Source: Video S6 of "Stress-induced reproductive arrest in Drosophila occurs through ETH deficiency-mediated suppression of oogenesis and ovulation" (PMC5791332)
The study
The authors examine how ecdysis triggering hormone (ETH), a peptide hormone, acts on the reproductive tract of adult female Drosophila melanogaster, and how heat and nutritional stress affect hormones and egg production.

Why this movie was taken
It is one of a pair of oviduct recordings, one treated with octopamine and this one with ETH. A dissected oviduct from an adult female (OAMB-Gal4/UAS-GCaMP6S; group-raised, day 5 in the methods) carries a calcium sensor in the oviduct epithelium. ETH (10 µM) is added to the bath during the recording, at a moment marked by a green arrow. Single panel, widefield camera, 40X water objective, 4 images per second in the methods, played at 8X speed. The field should be about 172 by 130 µm. Colour appears to be false colour for fluorescence intensity, blue low to red high; no colour key, clock or scale bar is visible in the first and last frames, and no structures are labelled there. The tissue can shift.

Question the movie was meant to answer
Does calcium in the oviduct epithelium change after ETH is added, and if so where, when and in what pattern?

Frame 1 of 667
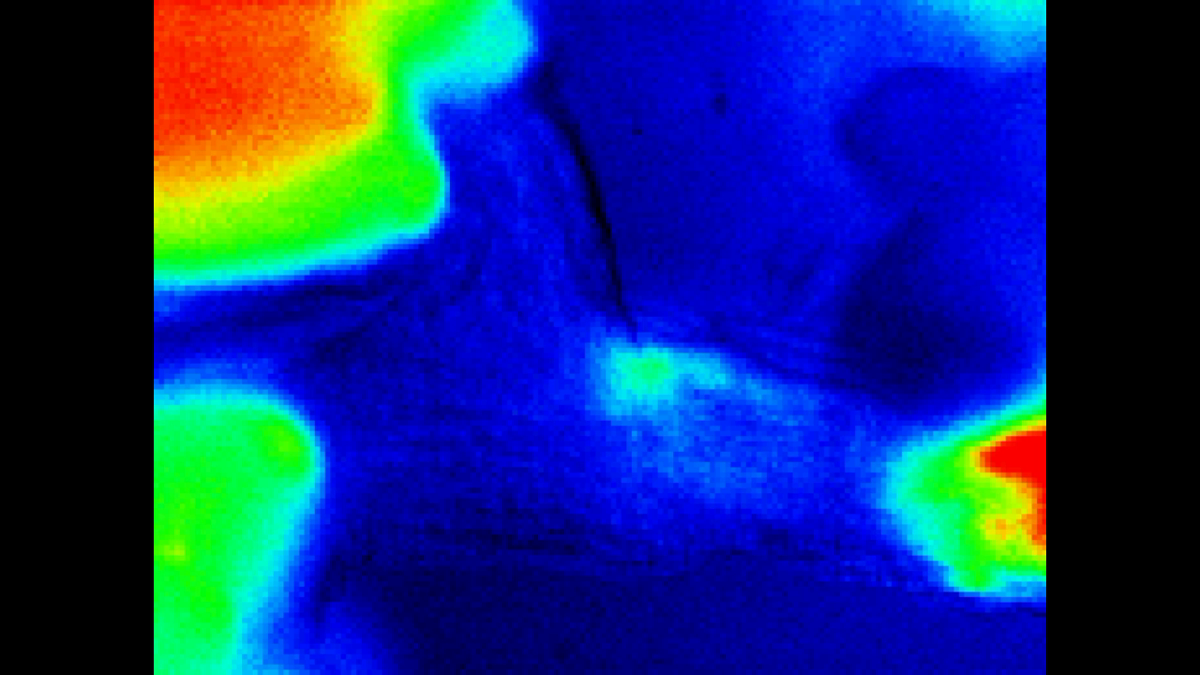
The oviduct carries eggs from the ovaries toward the uterus: two lateral oviducts merge into a common oviduct, each an epithelial tube wrapped in muscle. In other work, octopamine released by nerve endings on this tract acts on epithelial OAMB, a receptor that raises intracellular calcium and supports ovulation, probably through fluid secretion and coordination with muscle relaxation. OAMB-Gal4 places GCaMP6S in the epithelium, so a sustained brightening would report rising cytosolic calcium there. ETH has its own calcium-mobilizing receptor. The bath test asks whether the hormone can excite this tissue, but a response alone would not separate direct action on the epithelium from octopamine released by surviving nerve endings.

No ETH marker is showing, so this is probably baseline. Most of the pale-walled tissue across the centre gives a low GCaMP signal, consistent with epithelium at resting calcium. Fine striations along its margins are probably muscle fibres. One modest patch is brighter at a cleft, perhaps where the branches meet; it could be locally raised calcium, stronger expression or thicker folded tissue. The intense masses at the edges may be egg or follicle tissue, or thick oviduct, and since widefield adds out-of-focus light and autofluorescence, their brightness cannot yet be read as high calcium.

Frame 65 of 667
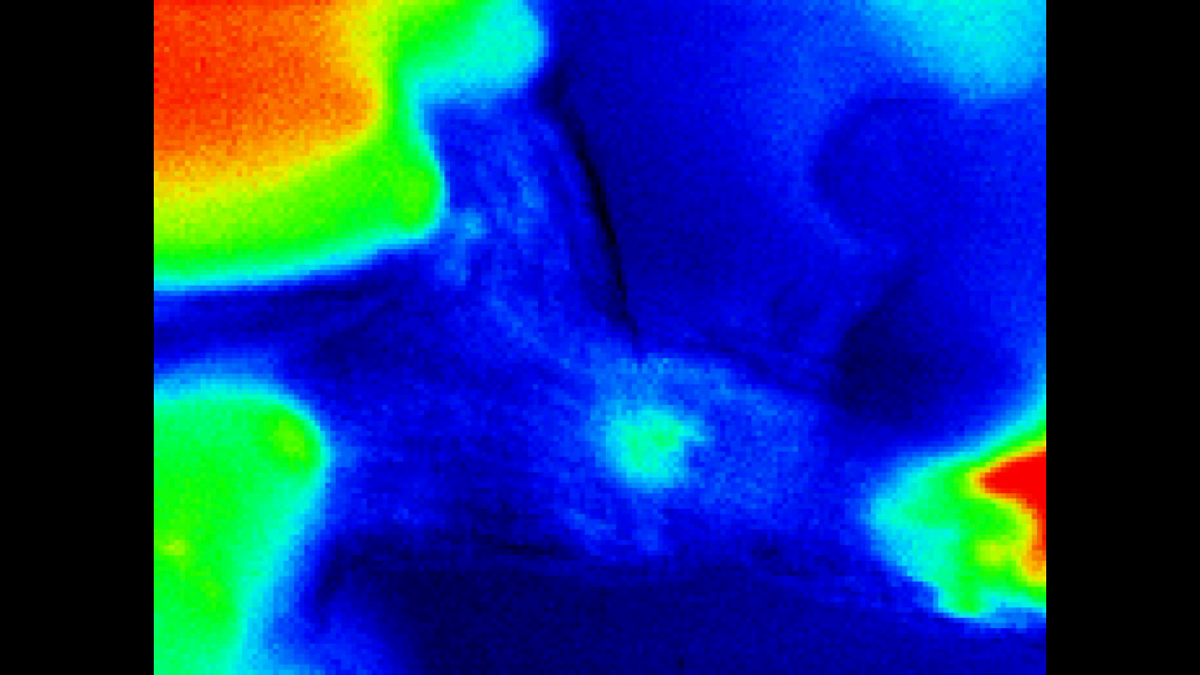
Small groups of oviduct epithelial cells are probably producing local calcium transients before ETH arrives, since no addition marker has appeared. The GCaMP patch at the cleft fades to near its surroundings, then a separate focus appears roughly 15 µm away, deeper in the junction region, strengthens and remains bright. The cleft itself barely moves, so displacement of one fixed bright spot is a poor explanation. This weakens the earlier alternatives of fixed strong expression or a thick fold.

If each movie frame is one camera image, the sequence takes about 16 s, a plausible pace for calcium release from internal stores followed by pumping back. Gap junctions could share the signal among neighbours, but no clear travelling front connects the two sites. Fainter flecks and streaks also brighten along the adjoining arm late on, though slight tissue movement may contribute. Most of the epithelium stays dim, so baseline is patchy rather than silent, and any ETH response must exceed this spontaneous activity.

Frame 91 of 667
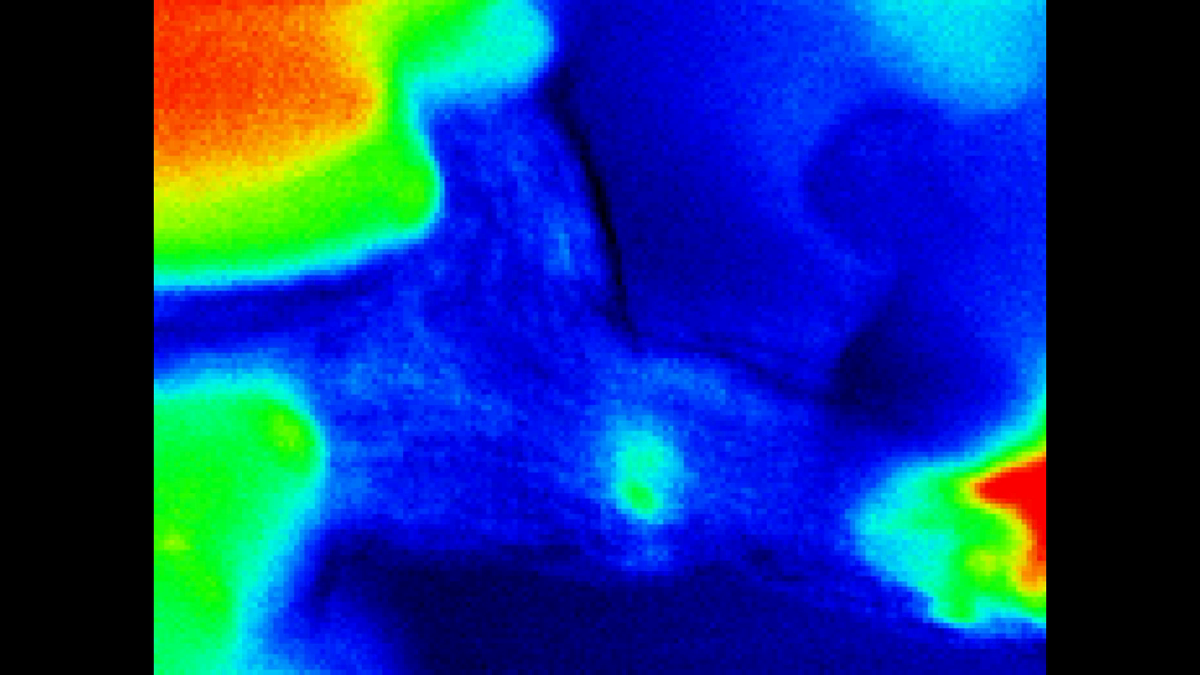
The oviduct epithelium is still producing local calcium activity without a visible ETH marker, and at the junction that activity now shifts between adjacent sites. The GCaMP focus intensifies, while the patch at the cleft, which had faded earlier, briefly brightens again and then subsides; a site that can fire again suggests repeated release and clearance of calcium. Later the main focus extends away from the cleft, and a second hot spot appears about 10 µm deeper as the original centre weakens. The cleft shifts slightly the opposite way, so simple drift does not explain this, although local folding could contribute.

That distance is probably only one or a few cells, so IP3 or calcium passing through gap junctions could recruit neighbours, but independent firing would look similar. Fainter, diffuse patches also come and go in the arm on the far side of the focus. Nothing synchronizes the tissue: most of it stays dim, so these remain scattered baseline events.

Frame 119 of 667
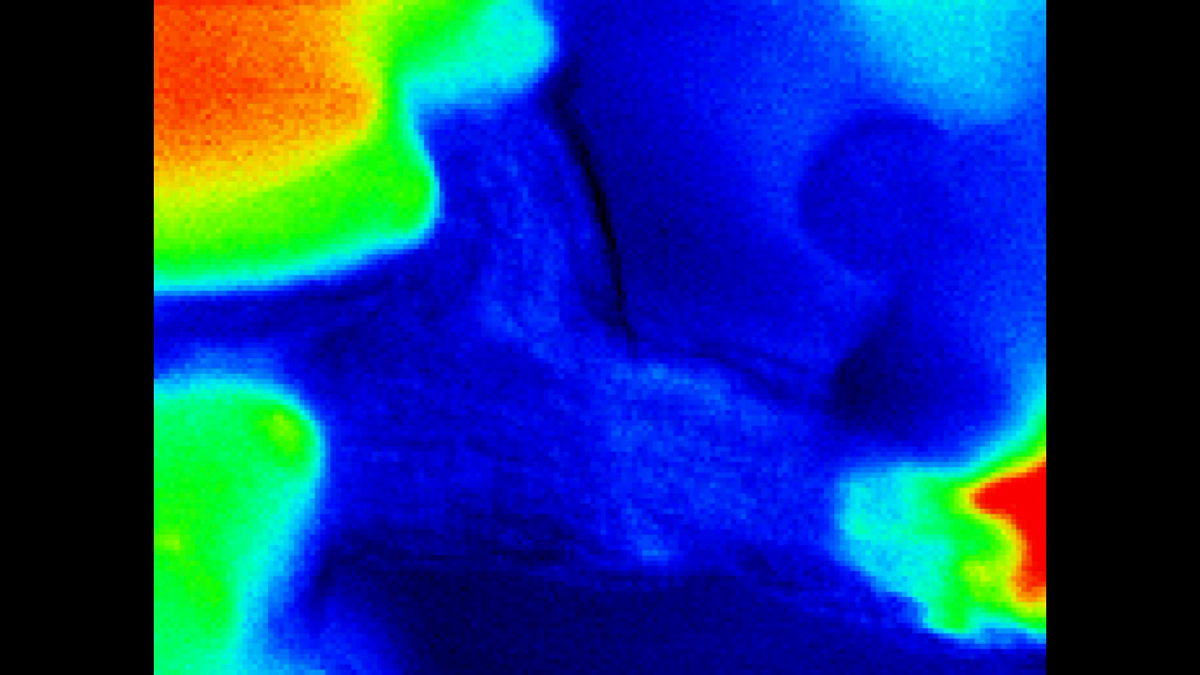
The epithelium at the junction runs a local calcium event to completion: the active zone moves through adjacent tissue to the oviduct's edge, then shuts off. The GCaMP focus first elongates away from the cleft, its peak shifting about 10 µm toward the opposite margin while the older part fades. The marginal spot outlasts the rest, shrinks, and has almost gone by the end. The stepwise spread now favours cell-to-cell recruitment, probably by IP3 or calcium through gap junctions, over independent firing. Pumps returning calcium to stores or out of the cell would explain the decline.

If each movie frame is one camera image, this takes about 7 s. A broad, faint patch in the neighbouring arm fades separately, while a site beside the cleft flickers again, so there is no shared rhythm. The bright mass beyond the junction moves about 3 µm closer, possibly by muscle shortening, too little to explain the signal's loss. No ETH marker is visible, so this remains apparent baseline.

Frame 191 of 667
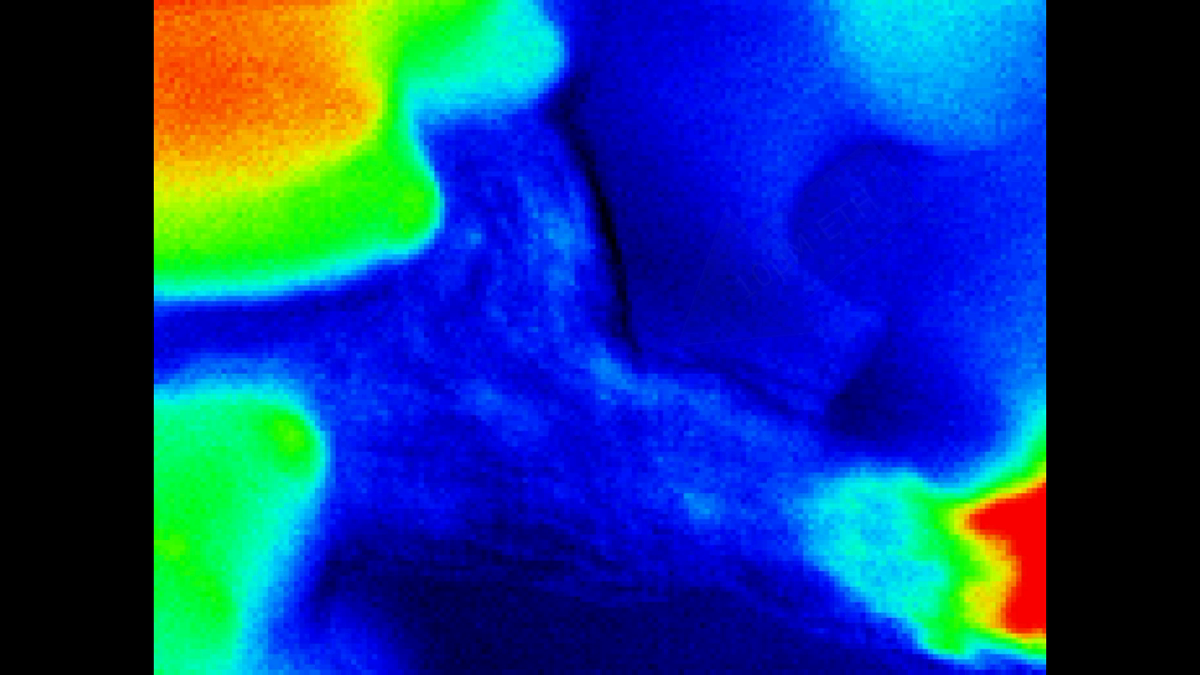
The oviduct epithelium goes from a lull to activity at several separate sites, just as the ETH label begins to appear. After the marginal event died out, the junction stayed near resting calcium apart from two brief sparks, one near the opposite margin and one near the cleft. A compact GCaMP focus then flared in the arm beside the intense mass, rising over about 2 s and fading over about 6 s, if each movie frame is one camera image. As it faded, cells at the cleft and along the opposite arm brightened, followed by fainter patches across the previously quiet central tissue.

These sites are tens of micrometres apart with dim tissue between them, so separate groups probably released calcium independently rather than passing on one wave. The faint "10 µM ETH" label is first discernible only at the end, after the rise began. ETH cannot yet be credited: spontaneous activity, disturbance from adding the solution, or a label that lags delivery could each explain the timing. The paler inner zone of the intense mass also extends about 5 µm toward the junction while its bright core stays at about the same distance. That could be an egg or tissue fold sliding along the duct, or slow filling of that zone with signal, but it would not readily produce such scattered flares.

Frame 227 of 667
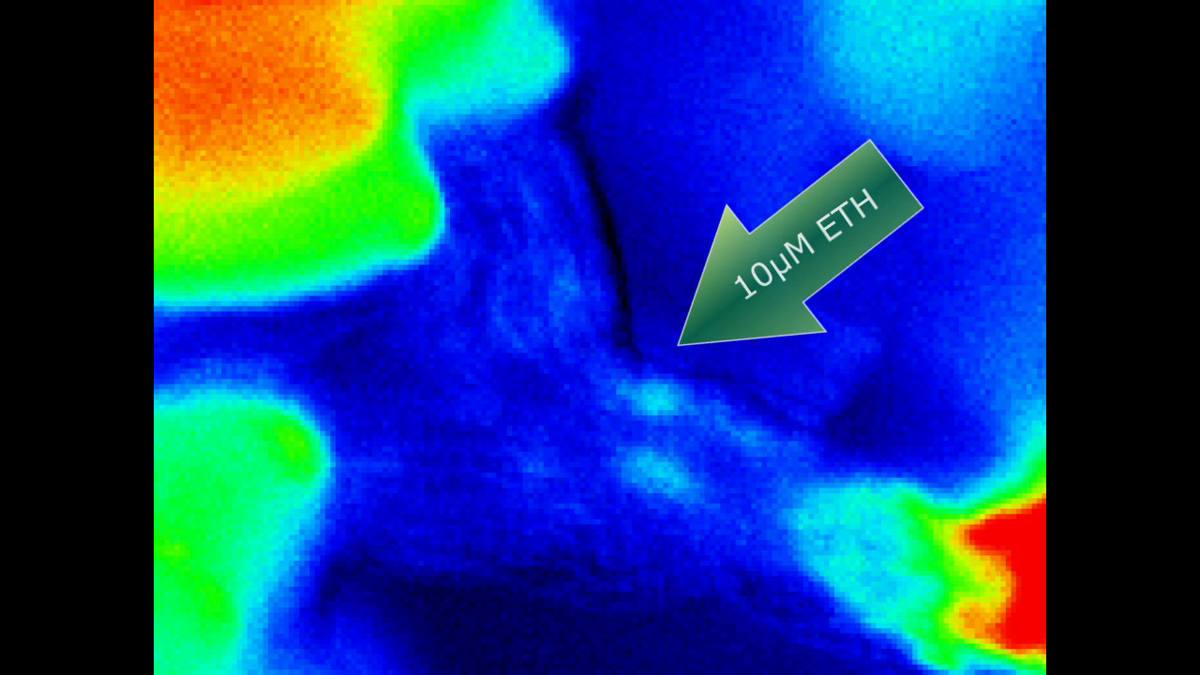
The oviduct epithelium keeps firing in local bursts while the ETH arrow fades in, and no coordinated response has followed yet. A GCaMP focus roughly 14 µm across flares in the central junction, contracts within about 1.5 s to a small spot nearer the opposite margin, then fades to a faint streak. This resembles the baseline event that moved the same way, so the path probably reflects how these cells are coupled or cleared of calcium rather than a new hormone effect. Cells in the arm beside the cleft stay active longer, about 7 s, with the peak shifting toward the cleft before it weakens.

Two foci about 14 µm apart then appear near the cleft within 1.5 s of each other, with dimmer tissue between. That could be chance, a shared input or the first ETH effect. Because the arrow fades in gradually, the exact delivery time is uncertain, and ETH may still be diffusing in. Most cells remain near resting calcium.

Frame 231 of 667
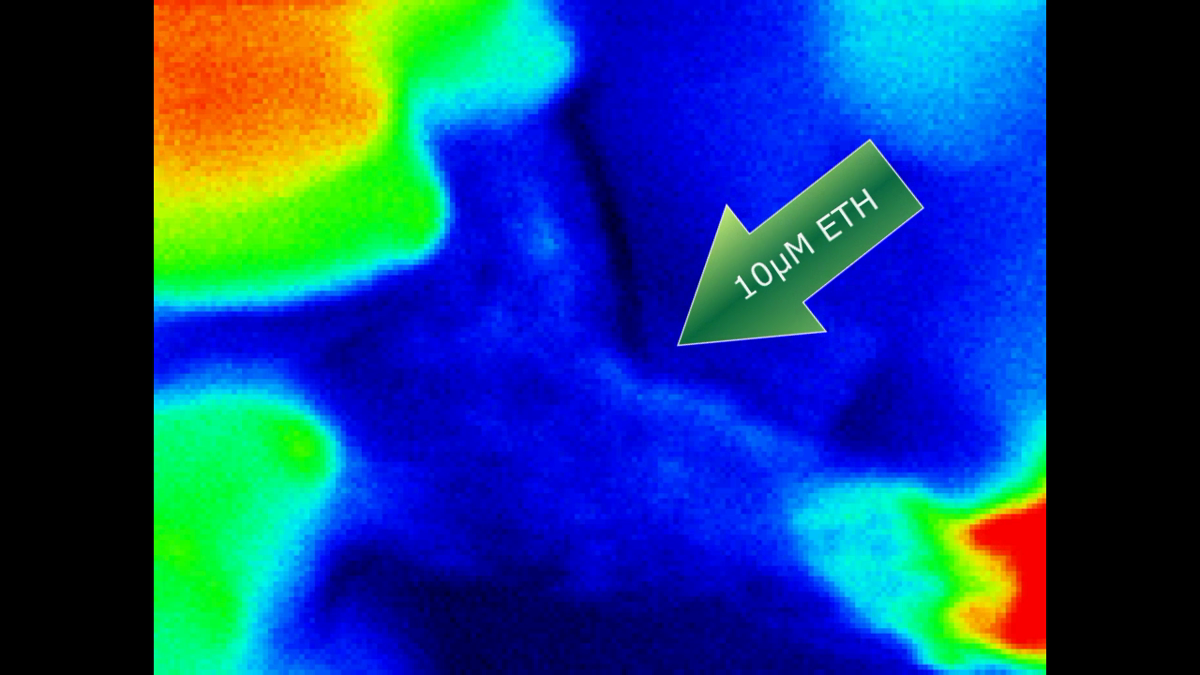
The two groups of oviduct cells near the cleft return to near-resting calcium instead of starting a sustained response to ETH. Both GCaMP foci disappear within about 0.5 s, if each movie frame is one camera image, leaving a faint band along the cleft margin, while a weak streak appears farther up the adjoining arm. That is fast for GCaMP6S, a slow sensor, but spots in this tissue switched off almost as quickly before, including the central flare as the label was fading in. The muscle striations and masses hold their positions across the step, so nothing here requires skipped recording time. These brief flashes probably involve only a little calcium in a few cells, and local folding or a small focus change may sharpen their loss.

The tissue then shifts slightly in depth: the cleft and muscle striations soften, and the outlines of the masses spread by no more than about 2 µm. Fluid entering the bath or muscle shortening could do this. The foci had already gone while the striations were still fairly sharp, so defocus does not explain their loss, but it could hide weak transients now. No tissue-wide calcium rise has followed ETH yet.

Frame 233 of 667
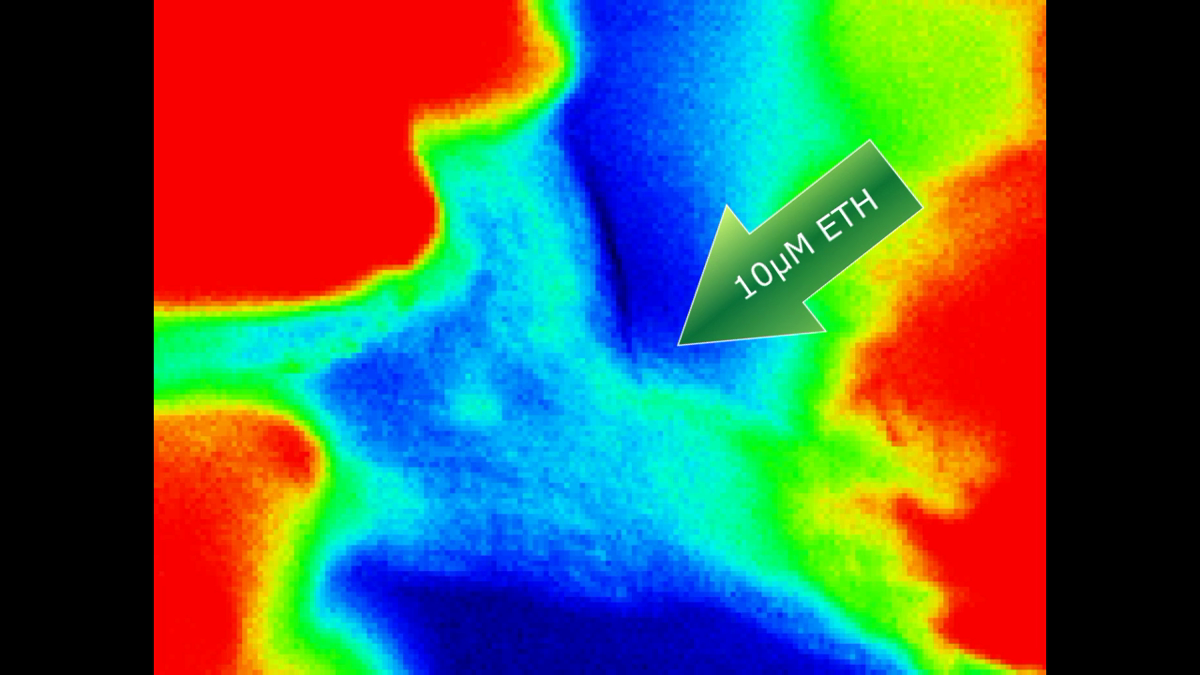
The oviduct epithelium cannot be credited with a calcium response here, because everything in view brightens at once. Signal jumps across the junction and all the arms, but the egg- or follicle-like masses rise just as steeply, and so do the dark cleft and the space beyond the oviduct's free margin, where there is no epithelium to carry GCaMP. Calcium in one tissue cannot light empty space. Extra light reaching the camera, or a change in illumination or exposure while the hormone was being added, is much more likely.

The gain is uneven: tissue beyond the cleft on the arrow's side, formerly dim, becomes one of the brightest regions, with a ragged border. Light entering from that side would do this. The step is complete within about 0.5 s, if each movie frame is one camera image, and the cleft and junction stay nearly in place, so neither movement nor a spreading wave explains it.

One small focus, about 10 µm wide, stands out above its surroundings in the central junction. It is the only candidate here for a real local calcium transient, like the earlier bursts. A true rise hidden beneath the added light cannot be excluded.

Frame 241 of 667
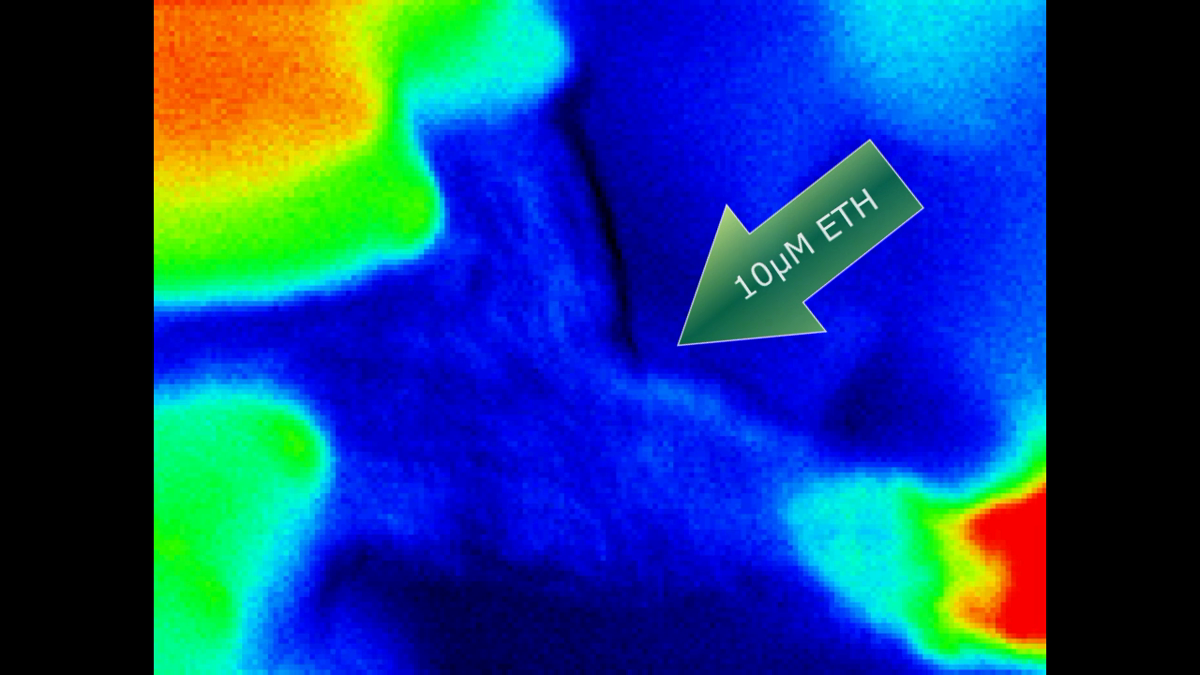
The oviduct epithelium is back at its resting pattern once the added light disappears, so the sudden brightening was not a response to ETH. While the light lasts, about 2 s if each movie frame is one camera image, the small central focus fades first, over about 1 s, as a brief local calcium transient would. The surrounding tissue and the masses dim only gradually.

Then the whole field drops in one step. The junction, masses and tissue on the arrow's side all return to nearly the brightness they had just before, with their outlines in the same places. GCaMP6S and calcium pumps could not reset every structure together, including masses and space without epithelium, whereas restoring the original lighting would. The unchanged positions also give no sign that a long stretch of recording is missing.

The light change comes while the ETH label is at full strength, so it may mark the handling that delivered the hormone, though the movie does not say so. Faint bands along the cleft and dim muscle striations remain, as in the earlier baseline. Any ETH response still has to emerge from here.

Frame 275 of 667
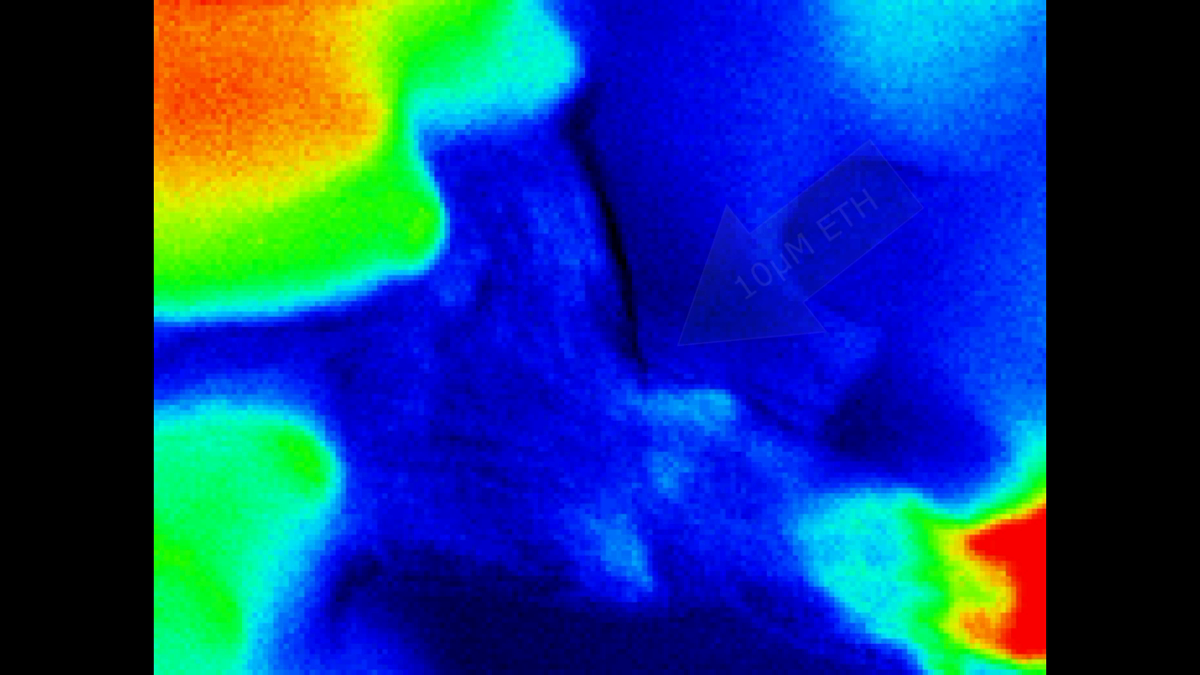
The oviduct epithelium resumes local calcium firing after ETH, now in a chain of sites across the junction, but still without a tissue-wide response. GCaMP brightens first in two adjoining groups of cells at the cleft's inner end. One soon fades, while the other stays moderately raised to the end, about 7 s if each movie frame is one camera image. A spot near the opposite margin follows and gradually elongates. Cells between them brighten only after that, dim, then brighten again within about 3 s.

Because the margin fires before the middle, a single wave crossing the roughly 30 µm from the cleft is unlikely. Separate groups probably release calcium repeatedly from stores, perhaps with some local coupling. Such overlapping, lingering activity could be an early ETH effect, but these sites were active at baseline and are no brighter now. The surrounding masses and junction shift together by a few micrometres, which fits drift or muscle shortening but not this on-off pattern.

